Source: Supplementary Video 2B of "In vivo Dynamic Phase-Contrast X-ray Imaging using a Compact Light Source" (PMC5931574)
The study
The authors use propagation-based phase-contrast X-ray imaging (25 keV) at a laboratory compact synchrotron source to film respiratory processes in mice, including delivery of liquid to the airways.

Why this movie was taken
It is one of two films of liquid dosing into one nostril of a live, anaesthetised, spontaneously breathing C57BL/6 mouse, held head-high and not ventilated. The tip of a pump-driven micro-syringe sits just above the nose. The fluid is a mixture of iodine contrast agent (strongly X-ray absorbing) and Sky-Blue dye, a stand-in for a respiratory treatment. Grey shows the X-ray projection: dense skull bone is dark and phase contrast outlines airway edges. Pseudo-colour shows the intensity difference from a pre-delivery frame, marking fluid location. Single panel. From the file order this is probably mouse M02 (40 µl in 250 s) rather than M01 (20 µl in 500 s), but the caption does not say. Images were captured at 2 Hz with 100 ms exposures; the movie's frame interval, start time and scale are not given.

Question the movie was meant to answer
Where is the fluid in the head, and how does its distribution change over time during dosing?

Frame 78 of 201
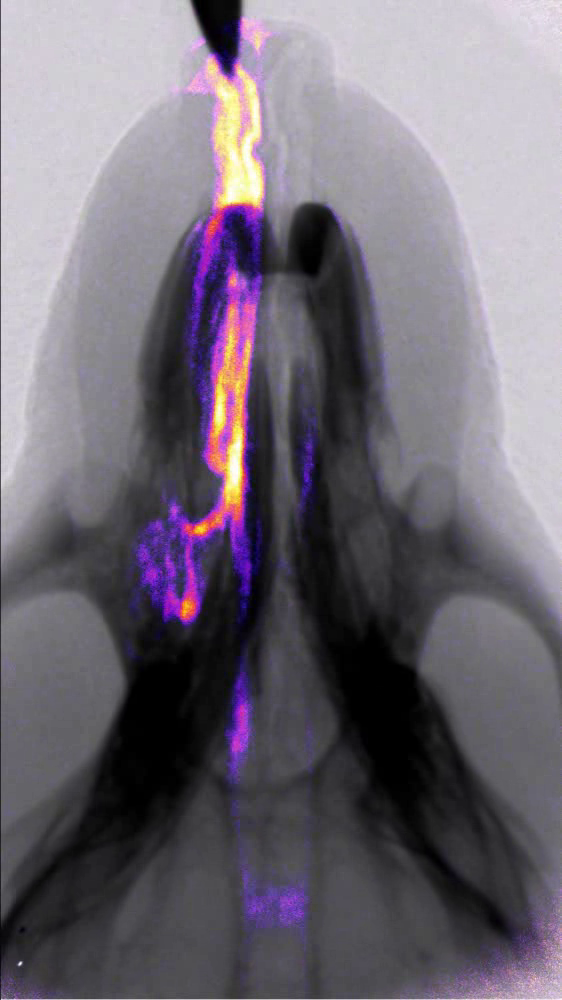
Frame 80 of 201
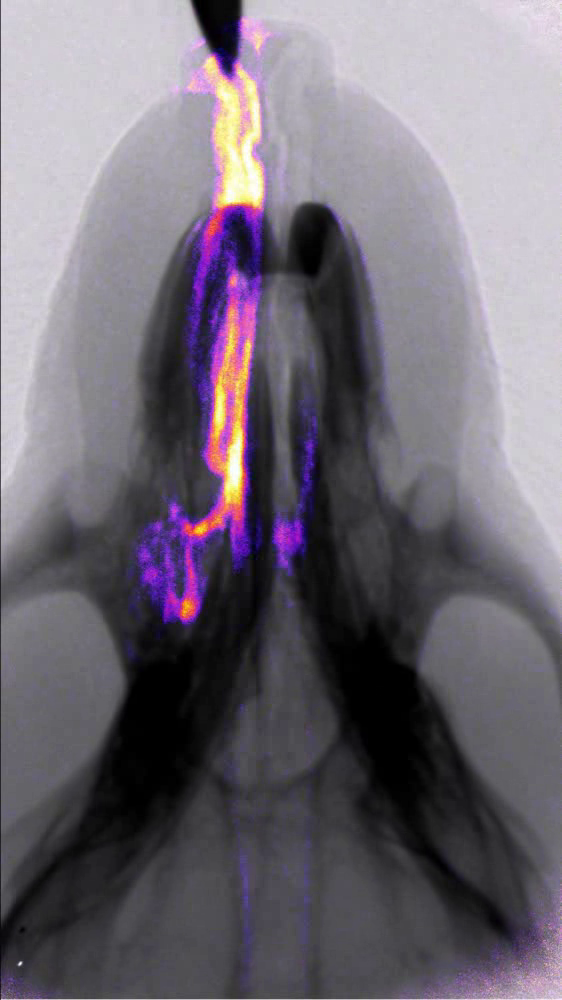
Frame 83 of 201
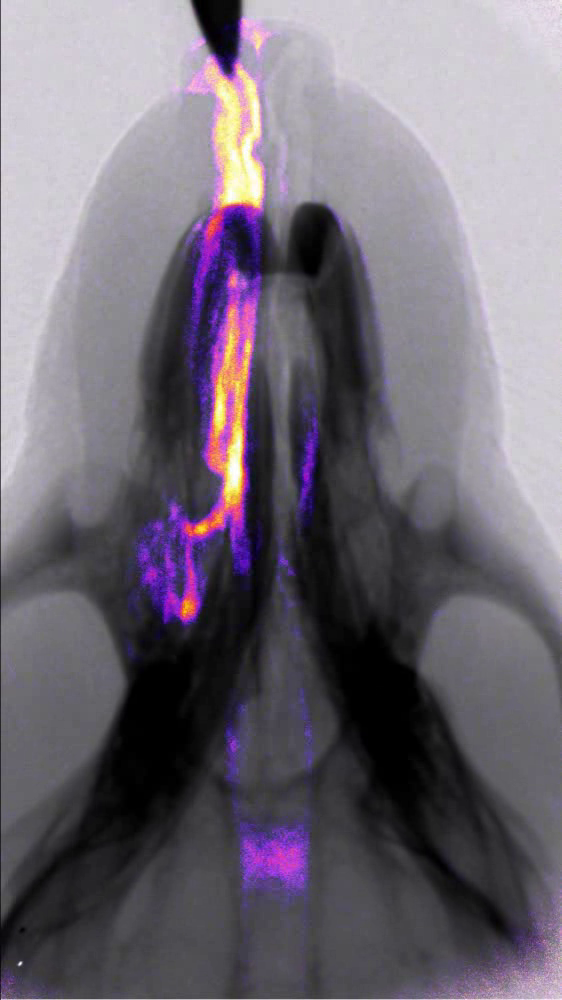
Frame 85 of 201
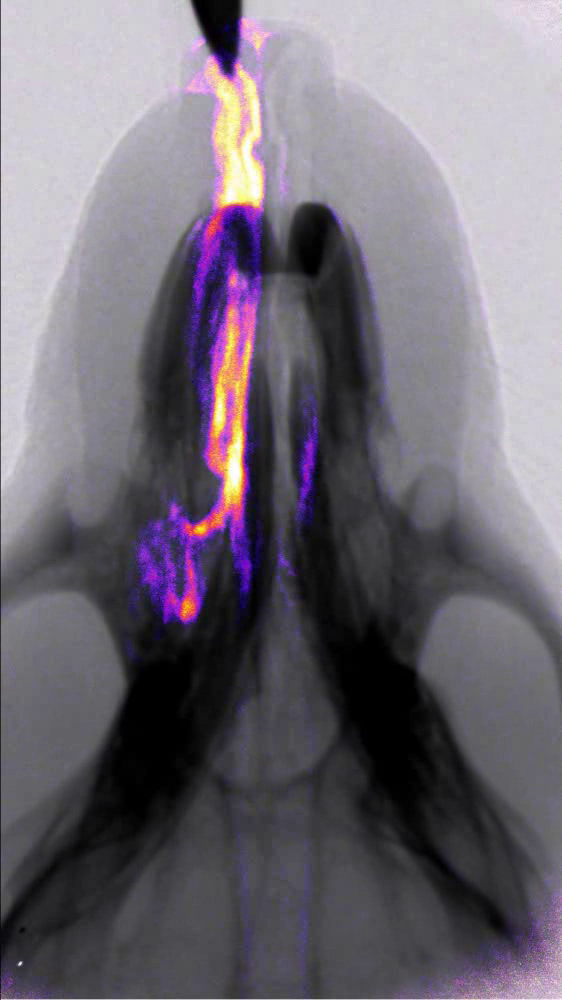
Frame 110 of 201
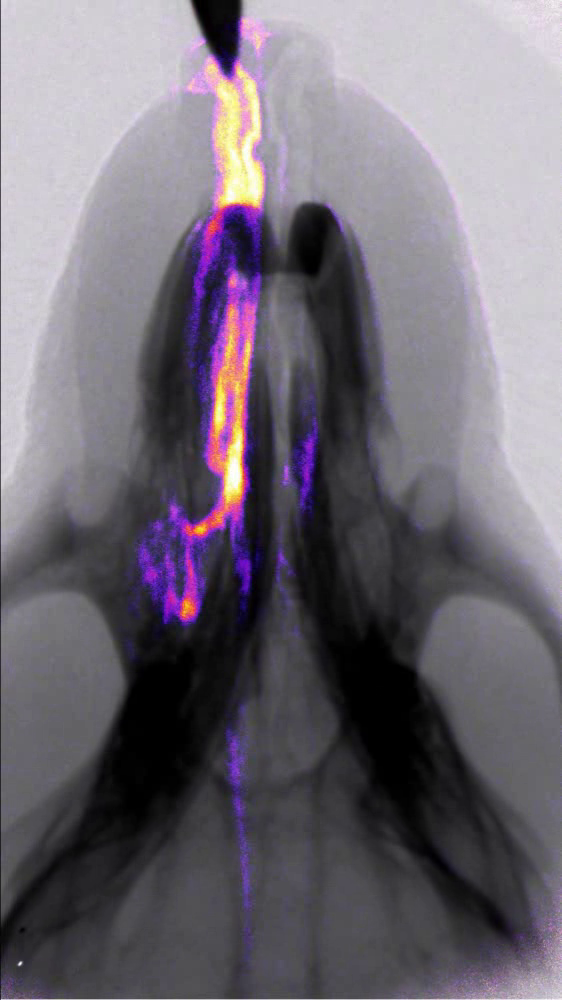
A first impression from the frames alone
Liquid enters the undosed side from behind, in steps, without its nostril filling. Iodine appears in the opposite passage at 64-65 and strengthens at 79-80 just as nasopharyngeal liquid disappears and a patch sits behind the septum; another gain accompanies a forward streak at 154. The two nasal sides join behind the septum, so retrograde transfer is anatomically possible. Inference: expired air carried the liquid. It means the other side may not be an undosed control in unilateral dosing studies.

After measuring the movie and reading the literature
Nose drops cross to the undosed side
In two of two filmed mice dosed through one nostril, liquid later appeared inside the opposite nasal passage; in one of them it visibly came in from behind and spread towards the nostril, by a mechanism not yet tested.

What could not be tested comes first. A single X-ray projection at two frames per second, without CT, dye sections, a blocked connection or a breathing trace, cannot show depth, the exact opening or the force that moves liquid.

What is seen: in 2 of 2 mice dosed through one nostril, a lasting pool forms inside the other nasal passage. This matters because researchers often leave that side as an untreated control, as the source paper notes.

In the main movie the order of arrival is clear for the first entry. The undosed side is blank through frame 63. At frame 64 a patch bridges the midline at the rear of the septum: the rear band reads 15.6 while the band nearer the nostril reads 0.3; one frame later the latter is 4.1. The centre then moves towards the nostril by frame 79, upward, since the mouse is held head-high. No earlier colour lies in the undosed vestibule or anterior passage. Frame-by-frame alignment is steady across onset, although drift does colour bone edges elsewhere and is larger at the frame-154 step.

The claim of steps is weaker. Seven midline-patch episodes occur; four are followed by a clear gain and three are not, including the final plug that visibly travels headward. The timing association has p=0.008-0.023, rising to 0.085 when one event is left out, from one animal and events chosen after viewing. Loss of nasopharyngeal liquid accompanies gains of at least 5 in only 4 of 11 cases. These results count against simple reflux on each breath. Between frames 80 and 85 the pool rises gradually.

The second mouse repeats the outcome, not the route. Its pool starts at frame 611 as a right rear signal peaks, but some anterior colour was already there, the head shifts soon after, and the pool then settles away from the nostril.

Best reading: passage through the rear connection, either sideways through the septal window or up from the nasopharynx. Mouse anatomy provides that window. Breathing out as the driver is an untested inference; I give it 0.4.

The paper does not report crossing: text, Figure 3 and Figure 5 were examined, and Figure 3 ends before it. Flow around the rear septum is known in humans, and mouse work uses the other side for comparison. What remains is a live example in two mice, with the route visible in one. An earlier synchrotron study of mouse nasal dosing could not be read and may contain it.

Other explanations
1. Drift or misregistration. It does colour incisor and skin edges. Frame by frame, face shift is (0.25 to 0.5,-0.5) px at f61-65, with one jump to (-0.25,-0.5) at f66, after onset; orbit (0.25,-0.5) throughout f61-66. At f79-81 face is constant and orbit changes 0.25 px. At f153-154 the face shift is larger, (1.5,-0.75), so the f154 step is less safe than the first two. Incisor and muscle controls are flat at f63-65. For the pool 0.03; for the vestibular septal line about 0.5.

2. Dosed-side liquid overlapping in projection. An uncoloured gap separates the pool from the dosed column. Not testable without CT; about 0.07.

3. Direct sideways passage through the septal window rather than reflux from the nasopharynx. At f153-154 dosed-rear chroma falls about 20,000 units as the undosed pool gains about 20,000, with no change in nasopharyngeal loss (NPleft +6,285). At f79-80 both dosed rear (-58,000) and nasopharynx (-86,000) lose while the junction gains 153,000 (nonlinear chroma). Not excluded; about 0.45 as a significant contributor.

4. Entry from the undosed nostril. Main movie: 0 pixels above 15 in the vestibule and anterior passage at f25-64, rear already 208 at f64; about 0.03 for first entry. For later gains it is less firmly excluded because vestibular septal pixels increase from f66. Video 2A: not excluded.

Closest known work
Nearest opened: PMC12125470, mouse nasal CFD: both sides merge at a septal window anterior to the nasopharyngeal meatus. Same connection; airflow only, inspiration, no liquid.

PMC3539067 (opened): human devices deliberately send flow round the rear septum and out of the other nostril. Same route in principle; driven, closed palate, human.

PMC2905357 (opened): single-nostril mouse dosing with the left side used as untreated comparison. Same practice; liquid not tracked, and its histology treated the sides as different, which speaks against heavy crossing under those conditions.

PMC8353152 (opened): single-nostril vector dosing; passages found do not address the other side. PMC13144561, PMC6927518 (opened): nothing on crossing in passages found. PMC12300537 (opened): no matching text.

PMC9151774 (opened) cites earlier SPring-8 imaging of fluid in mouse nasal airways; that paper was not found or read and may already report crossing.

Left as new: a live record of liquid reaching the undosed passage in 2 of 2 mice, rear-first in 1.

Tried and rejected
Drift as the source of the pool: rejected; a check phase correlation was noisy and gave up to -0.84 px on the face. 'Every patch adds liquid': rejected, 3 of 7 episodes did not. Nasopharyngeal clearance as the marker of transfer: rejected. Replication of the rear route in Video 2A: not obtained. Nostril entry first: rejected for the main movie only. Checks were script errors. Not run because impossible here: CT, dye sections, blocked connection, breath phase.

